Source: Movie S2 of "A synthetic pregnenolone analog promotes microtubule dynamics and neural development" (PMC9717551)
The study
The authors make chemical analogs of pregnenolone (P5), a steroid that cells can convert into other steroids, and test how P5 and the analogs affect microtubules in a test-tube assay, cultured cells, mouse neurons and zebrafish embryos.

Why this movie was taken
It is the P5 condition of a live-cell set; companion movies show solvent (DMSO) and one analog. A COS1 cell expresses CLIP-170 fused to mOrange (shown in grey), a protein that binds growing microtubule plus ends and is used to follow them. Steroid was added after transfection at 1 µM in 0.01% DMSO and kept on throughout; cells grew for 24 h before imaging. Single panel, deconvolved fluorescence microscopy, 60x objective. Methods give one image every 2 s for 1 min, but the file has 61 frames, so the real interval or duration is uncertain; no clock is printed. Scale bar 20 µm.

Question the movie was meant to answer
How does the CLIP-170 signal behave over time in a cell treated with P5, for later comparison with the other treatments?

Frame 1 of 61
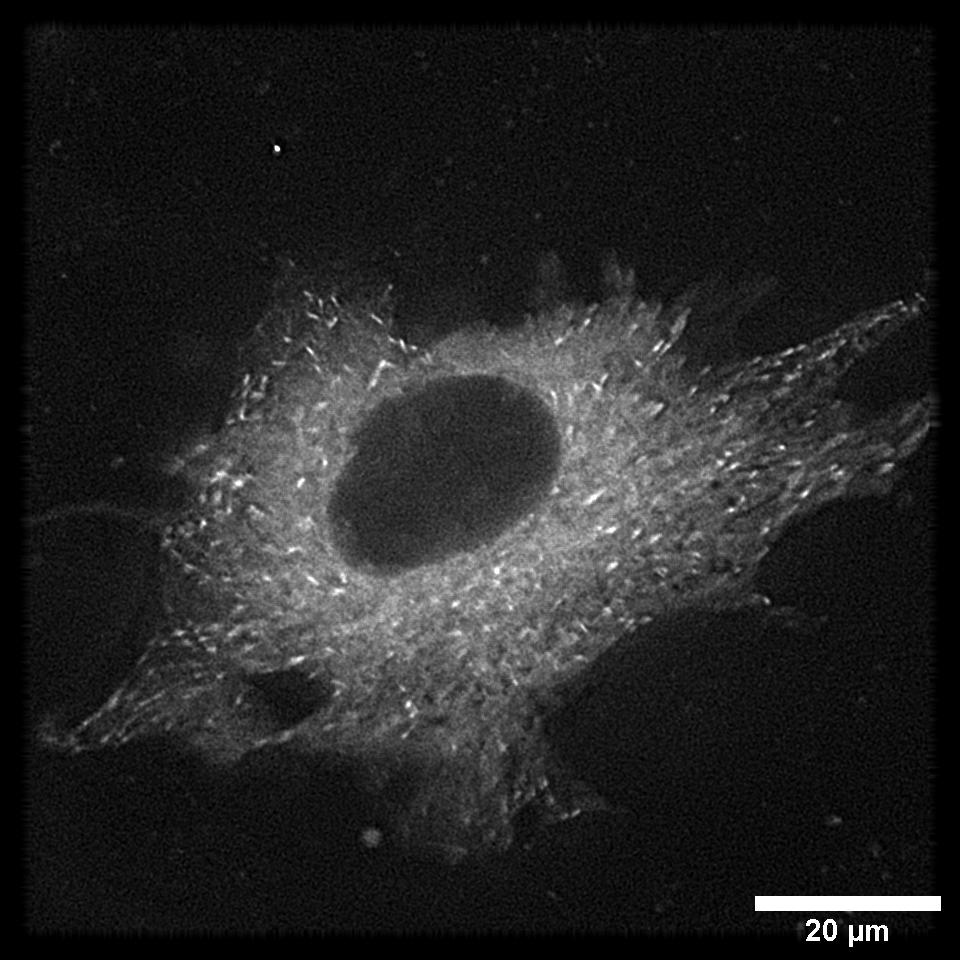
This COS1 cell is extending many microtubules at once, each growing plus end carrying a short cap of CLIP-170. From other work, CLIP-170 uses its CAP-Gly domains to bind EB1 and the tyrosinated tail of tubulin at fresh plus ends. Molecules exchange there within seconds, so a comet lasts only while its end grows and fades when the end pauses or shrinks. CLIP-170 also folds on itself, which limits binding, and earlier studies report that P5 binds it and favours the open form. The movie will show how comets move and persist in a cell already exposed to P5 for about a day, so it captures a settled state rather than the onset of a response.

The comets are short dashes about 1–2 µm long, scattered through the cytoplasm and dense near the edges. In the tapering extensions they line up with the long axis, suggesting bundled tracks leading to the tips; around the nucleus and at the broad margin their angles vary more. A large unbound pool fills the cytoplasm and is largely excluded from the nucleus. The fusion protein does not coat whole microtubules, as strong overexpression often causes. Growth direction, speed and any P5 effect cannot be judged from one frame.

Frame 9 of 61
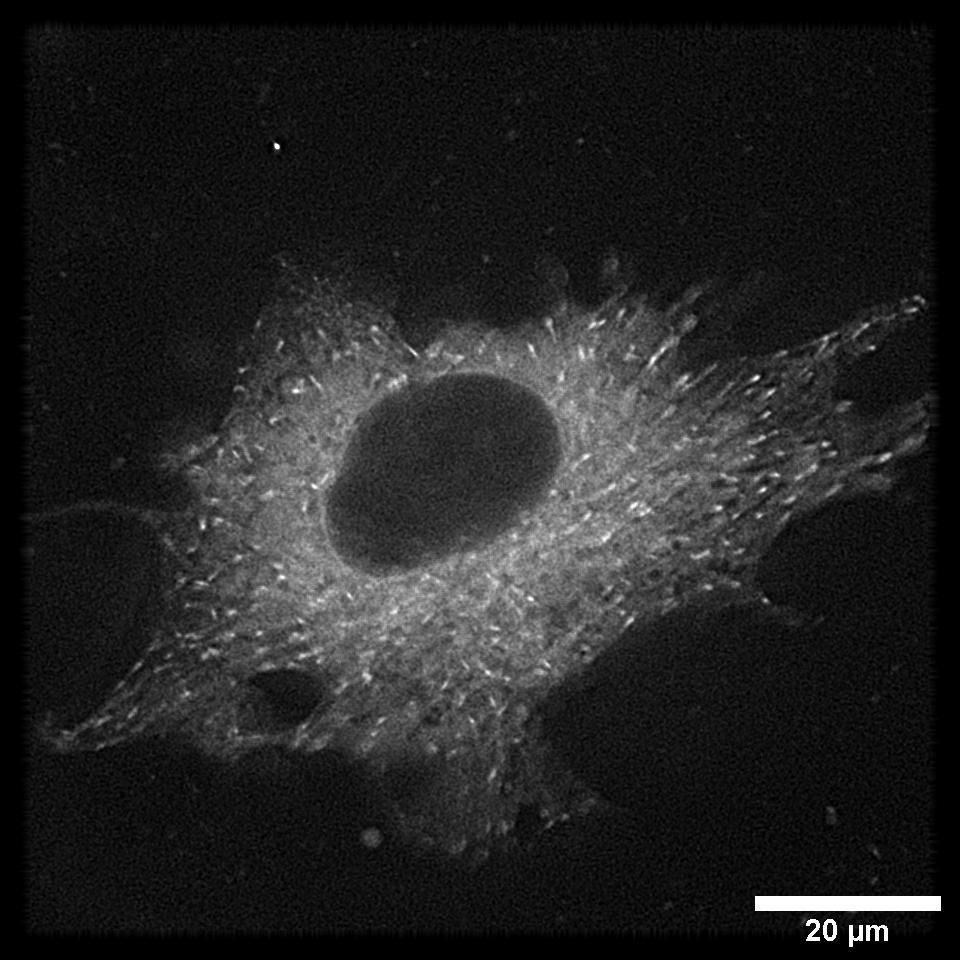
The microtubule array keeps renewing its growing ends while the cell holds its overall shape. Followed frame by frame, CLIP-170 comets advance smoothly, mostly outward from around the nucleus, at a median of about 0.54 µm per frame, so each cap rides on an end that is adding tubulin. Over eight steps that carries a cap about 4 µm, several times its own length, which explains much of the near-complete rearrangement. Other comets really do end: those crowded along the margin left of the nucleus have gone or dimmed, probably as their microtubules paused or shrank at the edge. New ones appear at other sites, including the margin above and to the right of the nucleus and the base of the large extensions. Comets remain numerous and short, with no gain in lattice coating, so CLIP-170 is still confined mainly to growing ends.

In the extensions, comets point along the long axis and run toward the tips, probably because new growth follows existing bundles. The uncertain frame interval, not the density of comets, is what keeps this from being a speed per second. Nothing yet can be credited to P5 without the solvent movie.

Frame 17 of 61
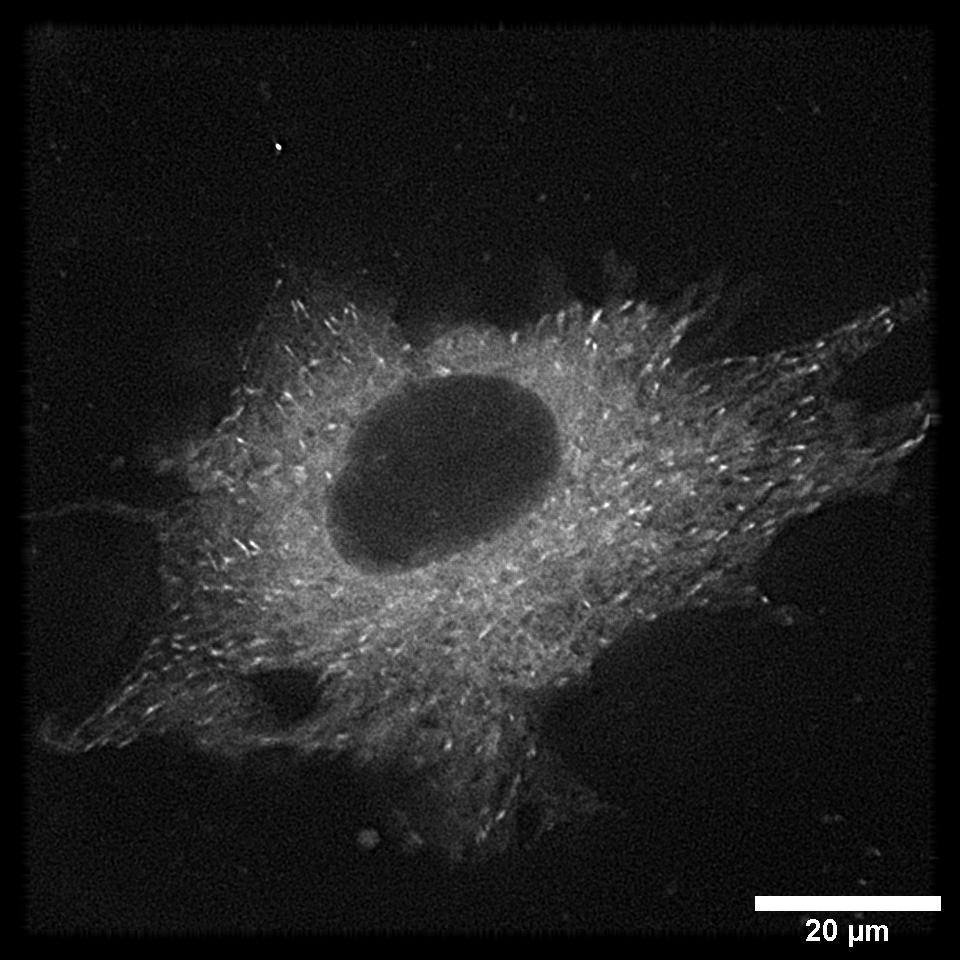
The microtubule array stays in a steady state of turnover: most growing ends are replaced again while their overall abundance and the cell's outline hold roughly constant. A minority of CLIP-170 comets can be followed all the way from frame 9, so some ends grow without interruption for at least eight frames, and new ones are just as short. Binding therefore still follows the fresh plus end, with no sign of CLIP-170 spreading along older lattice.

Growth also looks locally ordered. The near-parallel comets now left of the nucleus are several separate ends growing outward on similar courses toward that margin, and a few comets line up along one path in the lower lobe. At the narrow margin above the nucleus, a short row of ends grew up to the edge around frames 11–15 and has largely gone by now, a first local bout there. Neighbouring microtubules probably share tracks or are steered by the same cell geometry, although synchronized growth cannot be inferred. In the long extensions, comets keep their axial alignment and still reach close to the tips, so new ends continue to be supplied there. This persistence describes the P5-treated cell but does not show that P5 causes it.

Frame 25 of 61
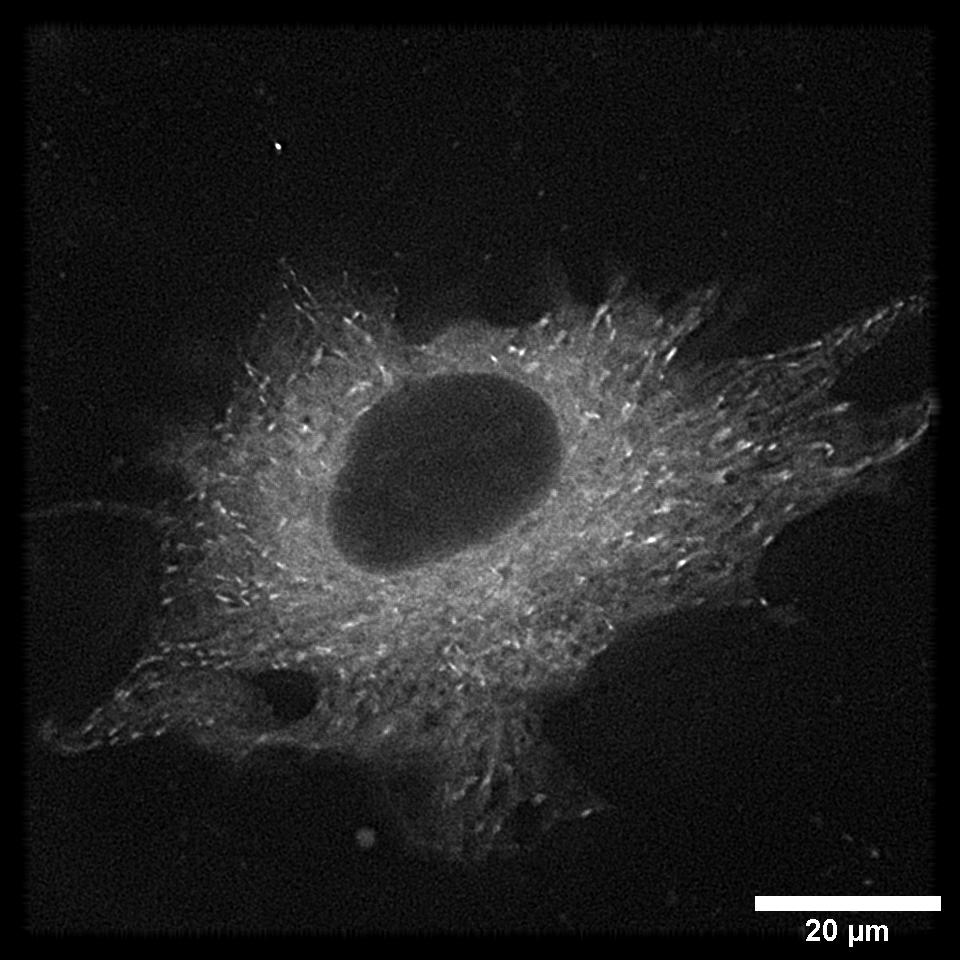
Growing plus ends keep reaching the cell's thin outer regions. CLIP-170 comets line up toward the tip of the upper-left lobe, somewhat more of them than at frame 17, while the small spikes above and right of the nucleus carry about as many as before. The near-parallel group left of the nucleus is breaking up as its ends run out to that margin, several of them having grown about 4–7 µm. Microtubules probably explore these protrusions continuously, with different ends arriving at different times.

Near-complete replacement need not mean frequent catastrophe. Comets still advance about 0.53 µm per frame, which would be 0.27 µm/s at 2 s per frame or 0.53 µm/s at 1 s. EB3 comets in HT-1080 cells average about 0.33 µm/s [PMC8606533], so the slower reading looks more usual. In the right-hand extensions one comet looks hooked, because one end growing outward meets another that has been growing up from below. Crossing ends explain that shape better than a single microtubule bent by an obstacle.

Comets remain short and numerous and the lattice uncoated, so the P5-treated cell shows no drift in CLIP-170 behaviour.

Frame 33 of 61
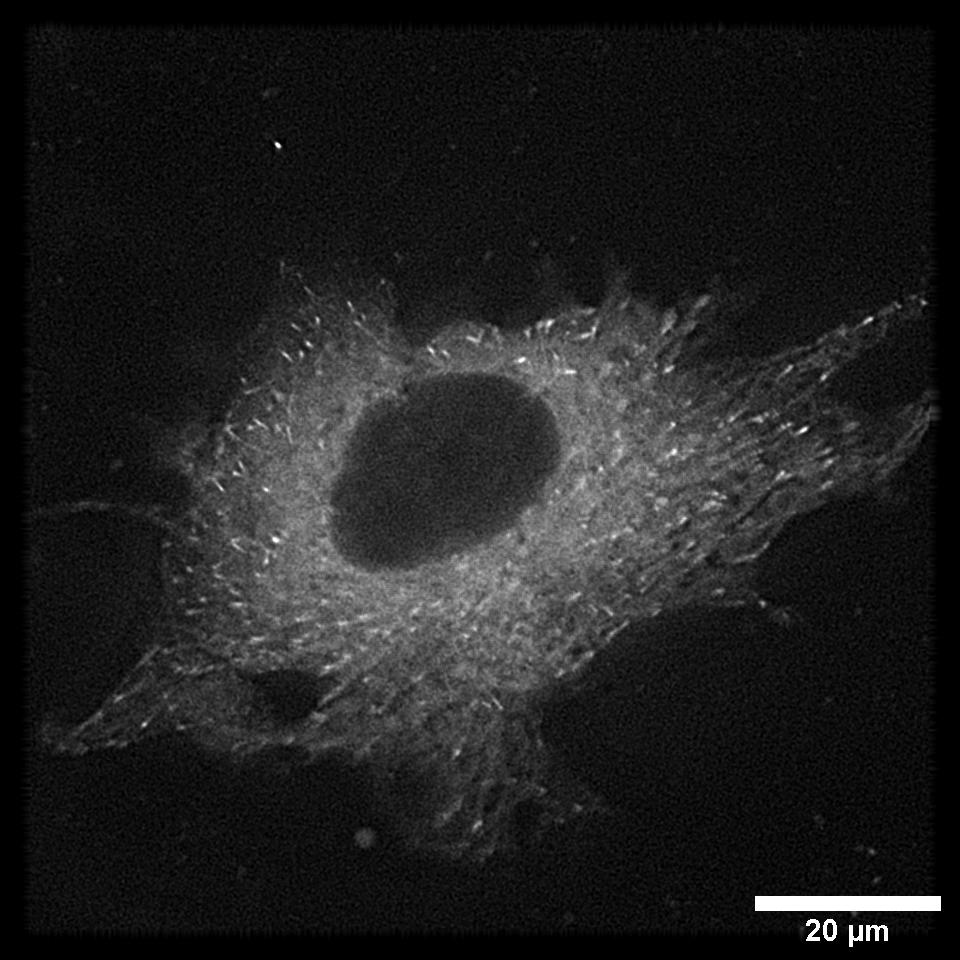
Growing plus ends have built up at the narrow margin above the nucleus. The few CLIP-170 comets there at frame 25 have become a crowded row, accumulating over several frames rather than flickering in at once. Some ends grow outward to the edge, while others run along the strip, one leftward and others rightward, so neighbouring microtubules here do not share one polarity. Some lie oblique or nearly parallel to the edge, as do comets strung along the concave border below and right of the nucleus. Microtubules probably bend along the cortex there instead of stopping at it, as seen in other flat cells.

Elsewhere, the upper-left lobe tip and the right-hand extensions hold fewer bright comets than at frame 25 or earlier, so supply to any one region fluctuates. The sharpness of the image as a whole does not change, so a general focus shift is a weak explanation, although a local tilt cannot be excluded.

Comets stay short and the lattice uncoated. In this P5-treated cell, growth is shifting between regions without a visible change in how CLIP-170 binds.

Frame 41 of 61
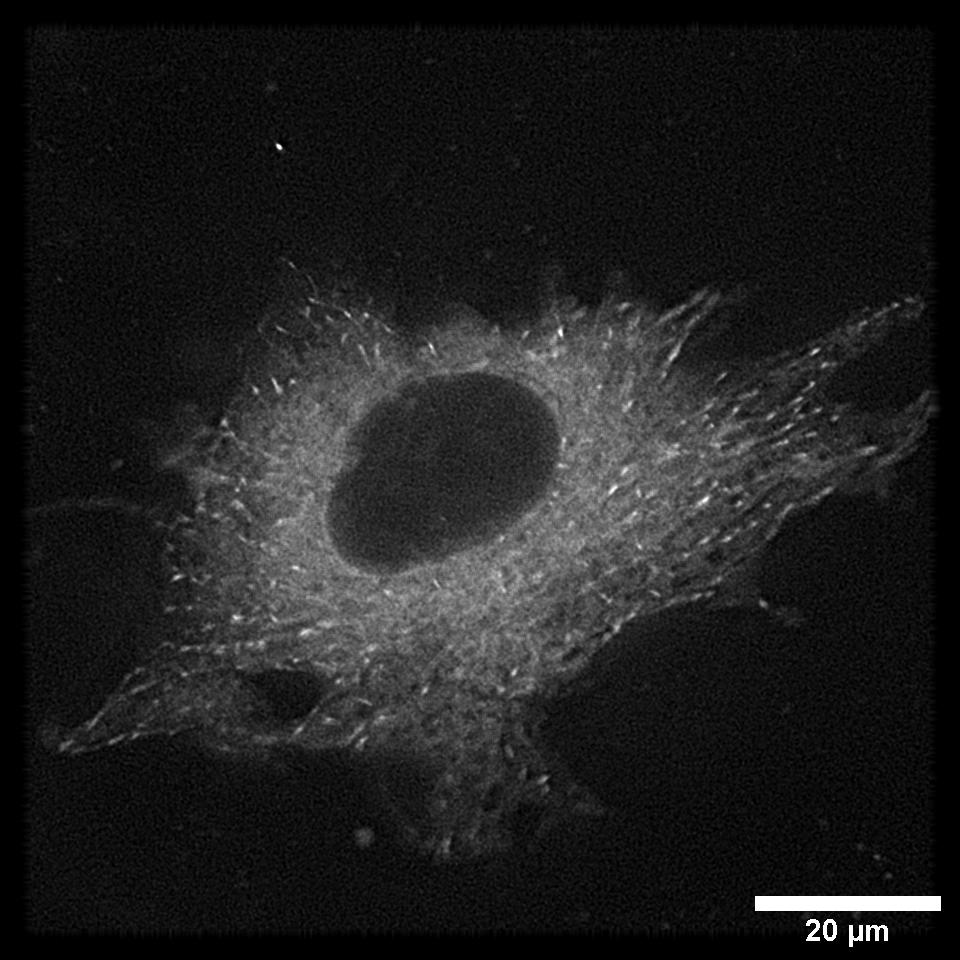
Growing ends have cleared from the narrow margin above the nucleus, while the right-hand extensions again carry many bright CLIP-170 comets. Most of the crowded row faded within about four frames, leaving a small cluster at its right end. Part of this clearing is transit: some ends grew rightward along the strip or outward toward the spikes and so left the row. The rest probably paused or shrank after meeting the cortex, since CLIP-170 leaves an end once growth stops. Image sharpness is unchanged between the two frames, so a general focus shift is unlikely to have produced these opposite changes.

In the right-hand extensions, comets form near-parallel files heading for the tips, and in the lower-left one they trace both borders to the tip, supporting growth along shared bundles. A few streaks in the upper-right spikes look longer than a comet; closely spaced ends or slight lattice binding could produce them. Most comets remain short, so this P5-treated cell shows no general lattice coating.

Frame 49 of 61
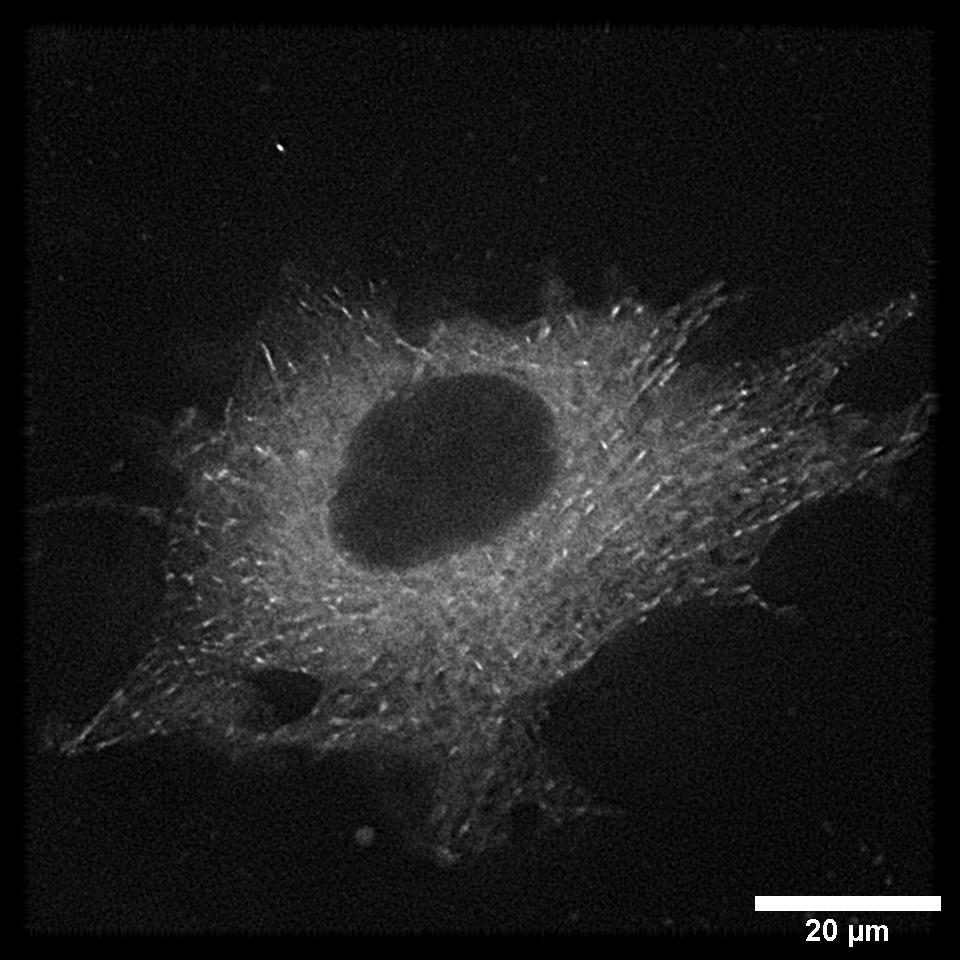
Plus-end growth has returned to the narrow margin above the nucleus while the long extensions remain full of comets. From about frames 44–46, two CLIP-170 comets run rightward along the corridor between nucleus and margin, roughly 5–6 µm apart and on nearly the same line, so a second end is following the path of the first. A slanting streak at the left of the same strip grows the opposite way, leftward, at an ordinary comet speed. Microtubules of opposite polarity therefore share this narrow space, probably turned by the nucleus and cortex. Image sharpness has not changed, so a local bout of growth is more plausible than a focus shift.

Several streaks reach about 3 µm or more, longer than most comets: the slanting one, one in the upper-left lobe and others in the upper-right spikes. The one in the upper-left lobe consists of two ends growing close behind one another and merging, both at ordinary speed. Crowded ends may explain the others too, although brief lattice binding is possible. They are few and local, so they show neither a general change in CLIP-170 binding nor a P5 effect.

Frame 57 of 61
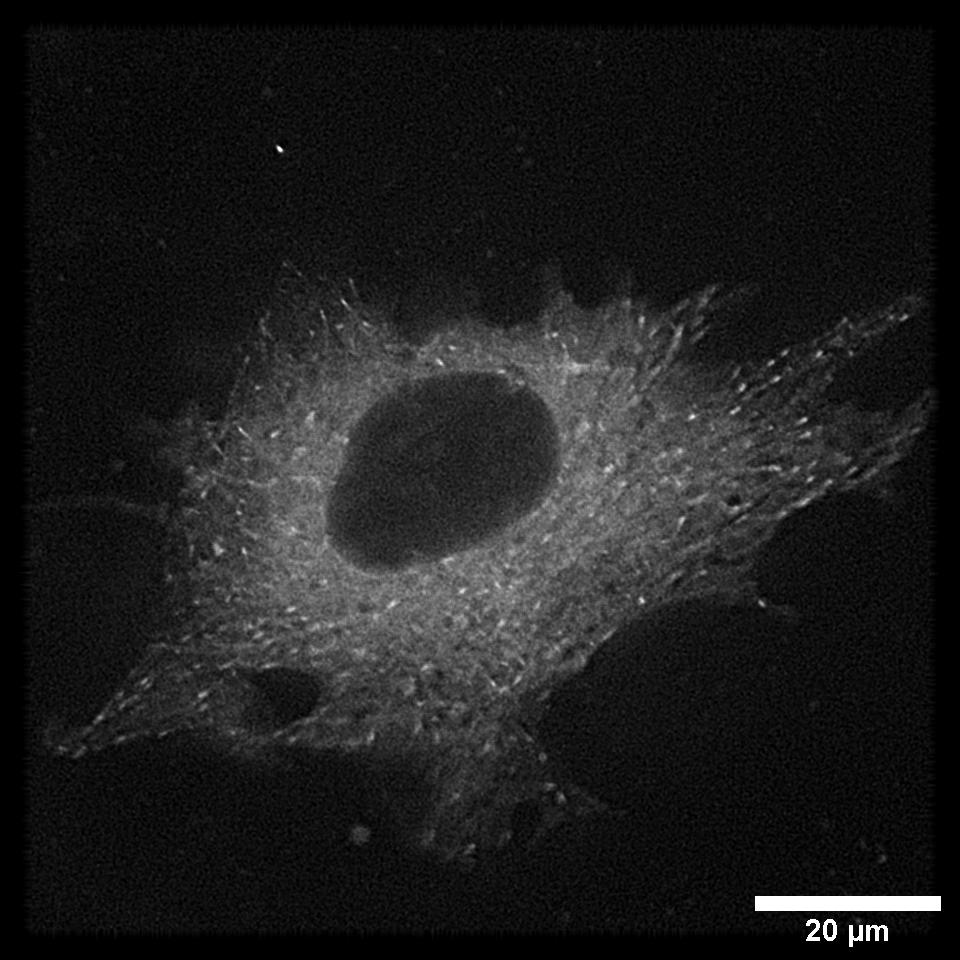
Two plus ends keep growing one behind the other along the corridor between the nucleus and the margin above it. Their CLIP-170 comets, about 5 µm apart with fainter signal between, form the beaded file that is clearest around frames 52–54. Both advance rightward at roughly 0.5–0.7 µm per frame. The leading one fades near the base of the upper-right spikes around frame 55, where its end probably stalled, lost its cap or left the focal plane. The following one continues past the nucleus and is crossed around frames 55–57 by a comet growing at a steep angle, so the bright patch that looks like a diffuse smear at frame 57 probably holds several ends close together rather than CLIP-170 left on the lattice. The common line supports the shared-track reading and gives this path a direction, toward the base of the spikes.

Comets still line the right-hand extensions. Below and right of the nucleus bright comets thin out around frames 52–53 and return by frame 57, more dot-like and more varied in angle. The change is local, and CLIP-170 in this P5-treated cell remains mainly at short, rapidly replaced growing ends.

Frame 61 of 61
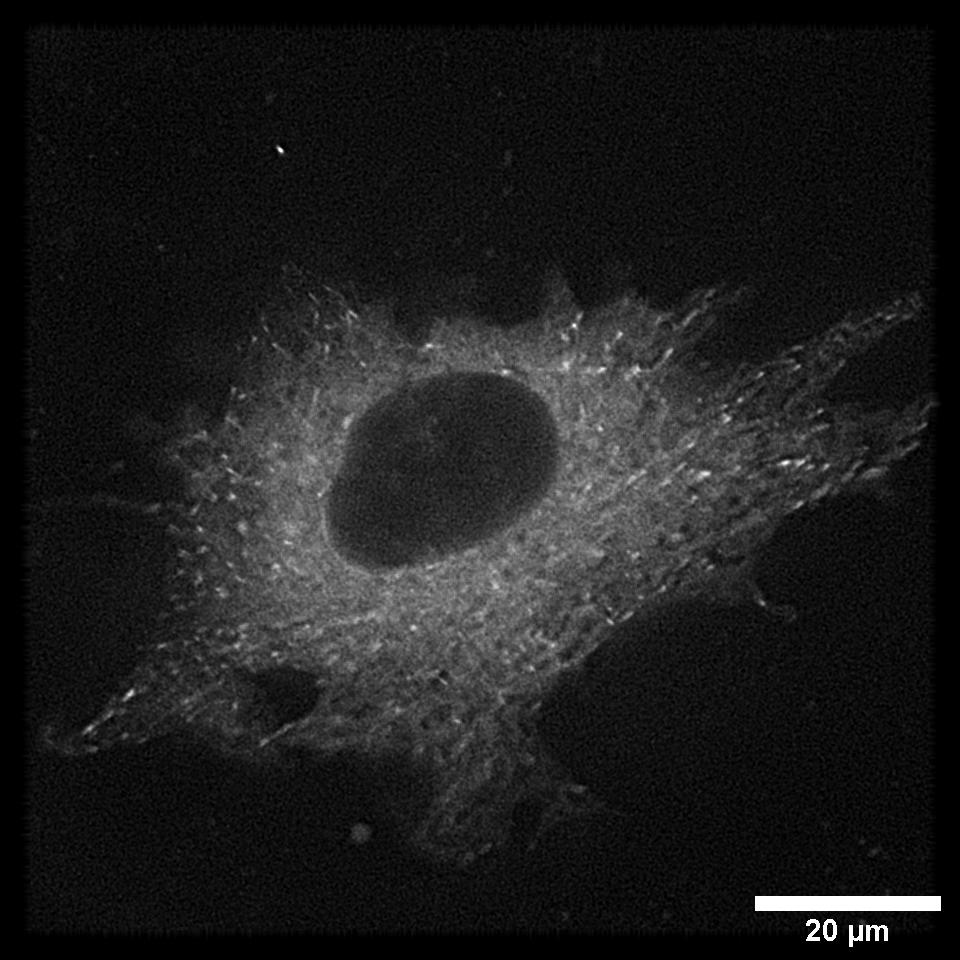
Plus ends are still growing along the corridor above the nucleus. The diffuse CLIP-170 patch resolves into a streak by frame 59 and then into separate comets, and the comet that has been advancing along this path since about frame 44 is again distinct at the head of that group, still moving at ordinary speed. Lost caps would not restore such a file, so crowding and crossing of ends best explain the earlier smear. A farther comet lies at the base of the upper-right spikes. It is already faintly visible one frame earlier, so nothing has jumped there; it is probably a separate end that brightened or came into view, or the earlier leading end after a slowdown.

Elsewhere comets are replaced as before, still axial in both the right-hand and the lower-left extensions. Through the last frame, CLIP-170 in this P5-treated cell mostly marks short, renewing plus ends that advance at the same pace as at the start, with no lasting lattice coating. One cell cannot show whether P5 sets that pace.

